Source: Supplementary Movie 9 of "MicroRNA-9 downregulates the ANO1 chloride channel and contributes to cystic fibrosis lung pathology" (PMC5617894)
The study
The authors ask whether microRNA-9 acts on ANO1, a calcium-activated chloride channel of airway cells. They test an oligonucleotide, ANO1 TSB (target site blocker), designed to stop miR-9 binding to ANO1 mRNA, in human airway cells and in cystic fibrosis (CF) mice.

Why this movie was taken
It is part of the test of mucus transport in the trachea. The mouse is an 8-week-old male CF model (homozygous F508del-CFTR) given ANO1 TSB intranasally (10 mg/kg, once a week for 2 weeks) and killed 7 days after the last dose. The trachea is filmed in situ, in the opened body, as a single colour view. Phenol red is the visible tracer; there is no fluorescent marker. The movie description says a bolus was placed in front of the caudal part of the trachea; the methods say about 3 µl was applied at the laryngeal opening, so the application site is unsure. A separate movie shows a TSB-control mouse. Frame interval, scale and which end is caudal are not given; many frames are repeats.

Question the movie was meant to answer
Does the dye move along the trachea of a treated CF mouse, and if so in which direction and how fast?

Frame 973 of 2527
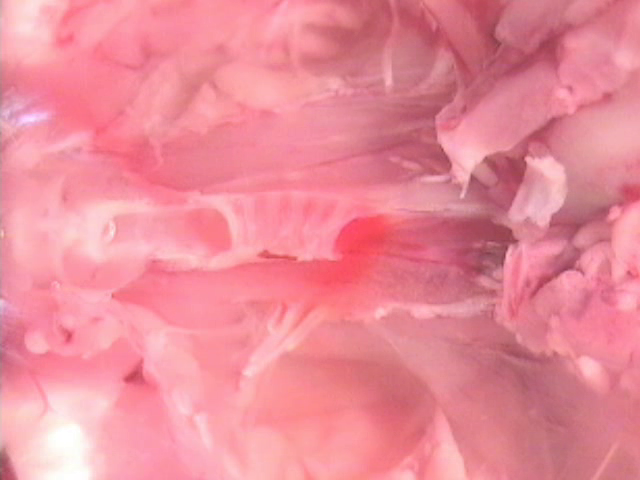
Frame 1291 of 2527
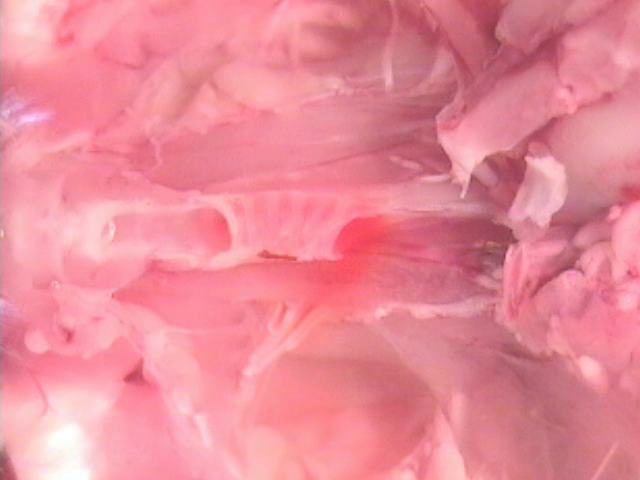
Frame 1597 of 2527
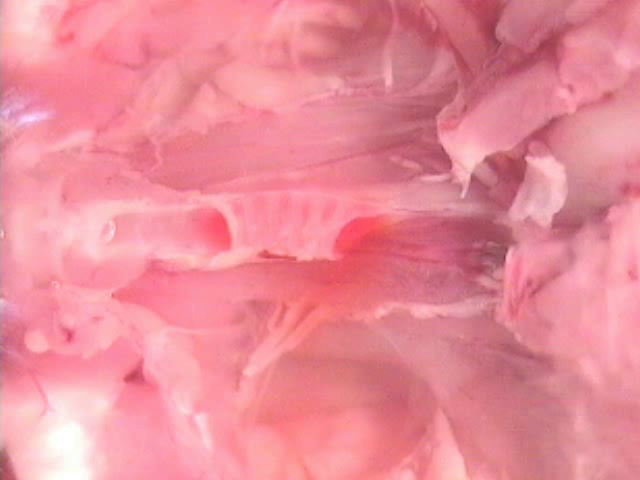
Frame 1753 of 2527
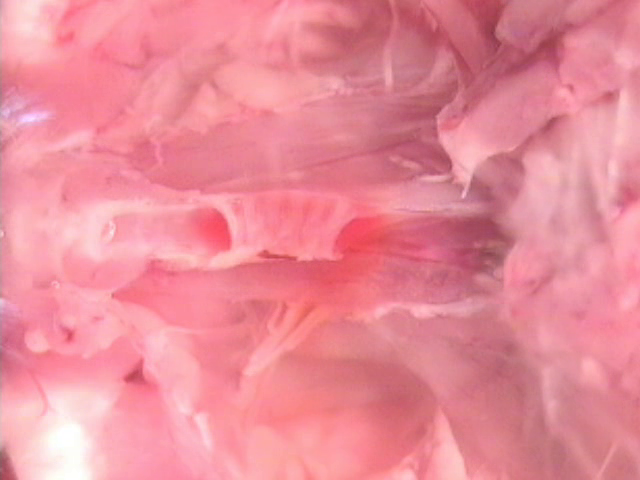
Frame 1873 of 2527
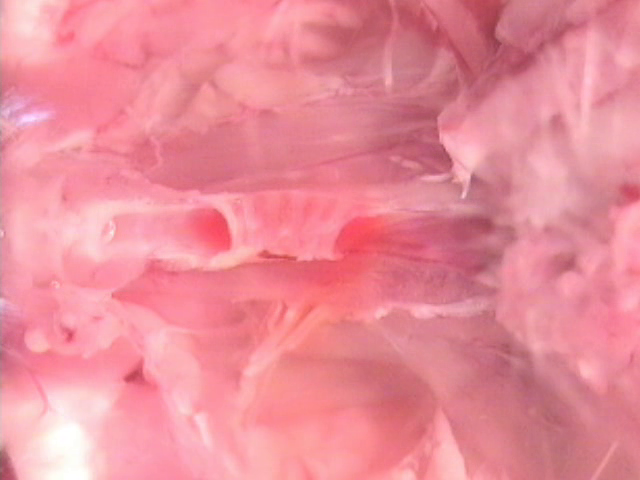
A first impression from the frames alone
Phenol red may show two tones: more orange on outer tissue, more cherry-red in the airway hollow. Seen: the pale strands fanning from the muscle beside the pool become orange to yellow-orange from about frame 867, and an orange fringe borders the pool. Dye collecting in the hollow stays cherry-red or pinkish, even when faint against a pale surface (about frames 1155-1372). Known: phenol red is a pH indicator, more yellow when acidic and redder when alkaline, and muscle acidifies after death. Inference: the tracer may be reporting a more acidic outer tissue and a more alkaline airway lumen. That would matter in CF because CFTR carries bicarbonate, and ANO1 may also pass some. The notes treat the dye only as a position marker. Main caution: lighting is uneven, the camera is uncalibrated, dye depth changes apparent tone, and some tissue near the rim and the rounded organ already look orange in frame 1.

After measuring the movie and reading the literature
Tracer dye turns orange on tissue beside windpipe
In two dissected mice, one treated and one control, the red tracer dye slowly turned more orange on tissue right beside the dye pool while dye inside the windpipe stayed near its starting colour; acid tissue after death is the likely but untested cause, and the movie gives no evidence about airway pH or the treatment.

No test of cause can be run on these files: there is no pH electrode, buffered standard or pH-insensitive dye. What follows separates the colour change, which is seen, from acidity, which is inferred.

Phenol red is a tracer and also an acid-alkali indicator. The first reader saw orange dye on outer tissue and cherry-red dye in the airway hollow. Measured against the pre-dye background, this holds beside the pool. At the end of the movie 69 of 79 tiles of outer tissue on the pool side have a blue-to-green absorbance ratio above 0.95, against 0 of 20 in the hollow and 0 of 36 over the rings. The shift grows slowly. Fresh dye drifting over the same strands earlier is the built-in control: at equal green absorbance fresh dye reads 0.71 and late dye 1.26, higher in all 1887 matched pixels. Late on, blue absorbance rises as green falls, as expected if red dye becomes yellow.

It is not general. Muscle farther left passes the threshold in only 15 of 47 tiles, and the pool itself drifts. In the control mouse, movie 8, the flank does so in 61 of 83 tiles and the rings in 5 of 77, but only 18 of 83 flank tiles exceed that movie's noise, ring and pool dye drift slightly, and one dyed outer patch does not yellow at all (0 of 12). In the explanted trachea of movie 11, without neck muscle, dye stays red.

Acid tissue is the best explanation, at about 65%. Acid phenol red absorbs near 430 nm, alkaline near 560 nm, and a camera registers this in green and blue. The mice were killed with CO2, which brought rat brain to pH 6.0 rather than 6.8; ordinary post-mortem acid may suffice. Dye binding to tissue protein is the main rival and would also explain patchiness.

The alkaline-lumen half fails. Hollow dye equals fresh dye in the same pixels (0.78 against 0.79), and later is slightly yellower (0.80 against 0.75), the wrong direction. The link to bicarbonate, ANO1 or cystic fibrosis should be dropped.

The paper uses the dye only as a position marker; Fig. 7b plots speed, Supplementary Fig. 20 chloride, and keyword searches of reviews and supplements found no colour change. The nearest papers are phenol red ratio pH in solution (PMC12650545) and by camera (PMC5038618). What remains new is small: two in-situ movies, one mouse each, showing the known indicator behaviour, and a caution for reading dye colour as dye amount.

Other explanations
R1 Protein or tissue binding shifts dye spectrum or pKa (about 22%, alone or as main part). For: slow, confined to some tissues, would also fit patchiness. Against: nothing decisive; not testable here, search found no usable paper.
R2 Dye amount, background colour or camera response (about 5%). Against: matched pixels and absorbance, other transfer functions, undyed nulls. For: uncalibrated camera, saturated red, small drift in movie 8.
R3 Dye depth or scattering (about 6%). Against: dye seen through the tracheal wall stays at 0.74, 0/36 tiles; expected sign opposite (inference, not modelled).
R4 Blood, myoglobin or lighting (about 2%). Against: undyed tissue unchanged. A dark streak near a clot in movie 8 was left out as possible blood.
R5 Lumen made alkaline by ANO1 or treatment, readable here (about 1%). Against: hollow equals fresh dye or is slightly yellower; rings-versus-flank split also in the control mouse.

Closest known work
Nearest: PMC12650545 (opened): phenol red 430/560 nm ratio reads pH independently of concentration; same principle, but calibrated solutions. PMC5038618 (opened): camera RGB readout of phenol red acidification, green and blue change, red does not; same readout, in a gelatin/paper assay. PMC5012886 (opened): CO2 killing acidifies rat brain; possible cause, other tissue. PMC5617894 (opened): source; same assay, colour unused. PMC10666107 (opened): TMEM16A has a role in CF nasal airway surface pH; relevant to the rejected lumen reading. Left as new: only that dye in this tracheal transport assay changes colour beside the pool in two in-situ movies. Search covered titles and abstracts of open papers only.

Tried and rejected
Uneven results are kept: left muscle 15/47, mid muscle inside null, movie 8 bottom right 0/12, movie 8 flank only 18/83 beyond null, pool drift. Region traces with undyed-region correction: sign unchanged, but correction fails near frame 1900 (floating debris). Unmatched plume comparison: plume denser, replaced by matching. Raw values: same sign, but only 60 matched pixels. Whole-dye percentiles: too coarse for movie 8, redone on fixed pixels and tiles. Conversion to pH and treated-versus-control size: rejected, no standards, one mouse each. My earlier wording that outer tissue in general turns orange is withdrawn.

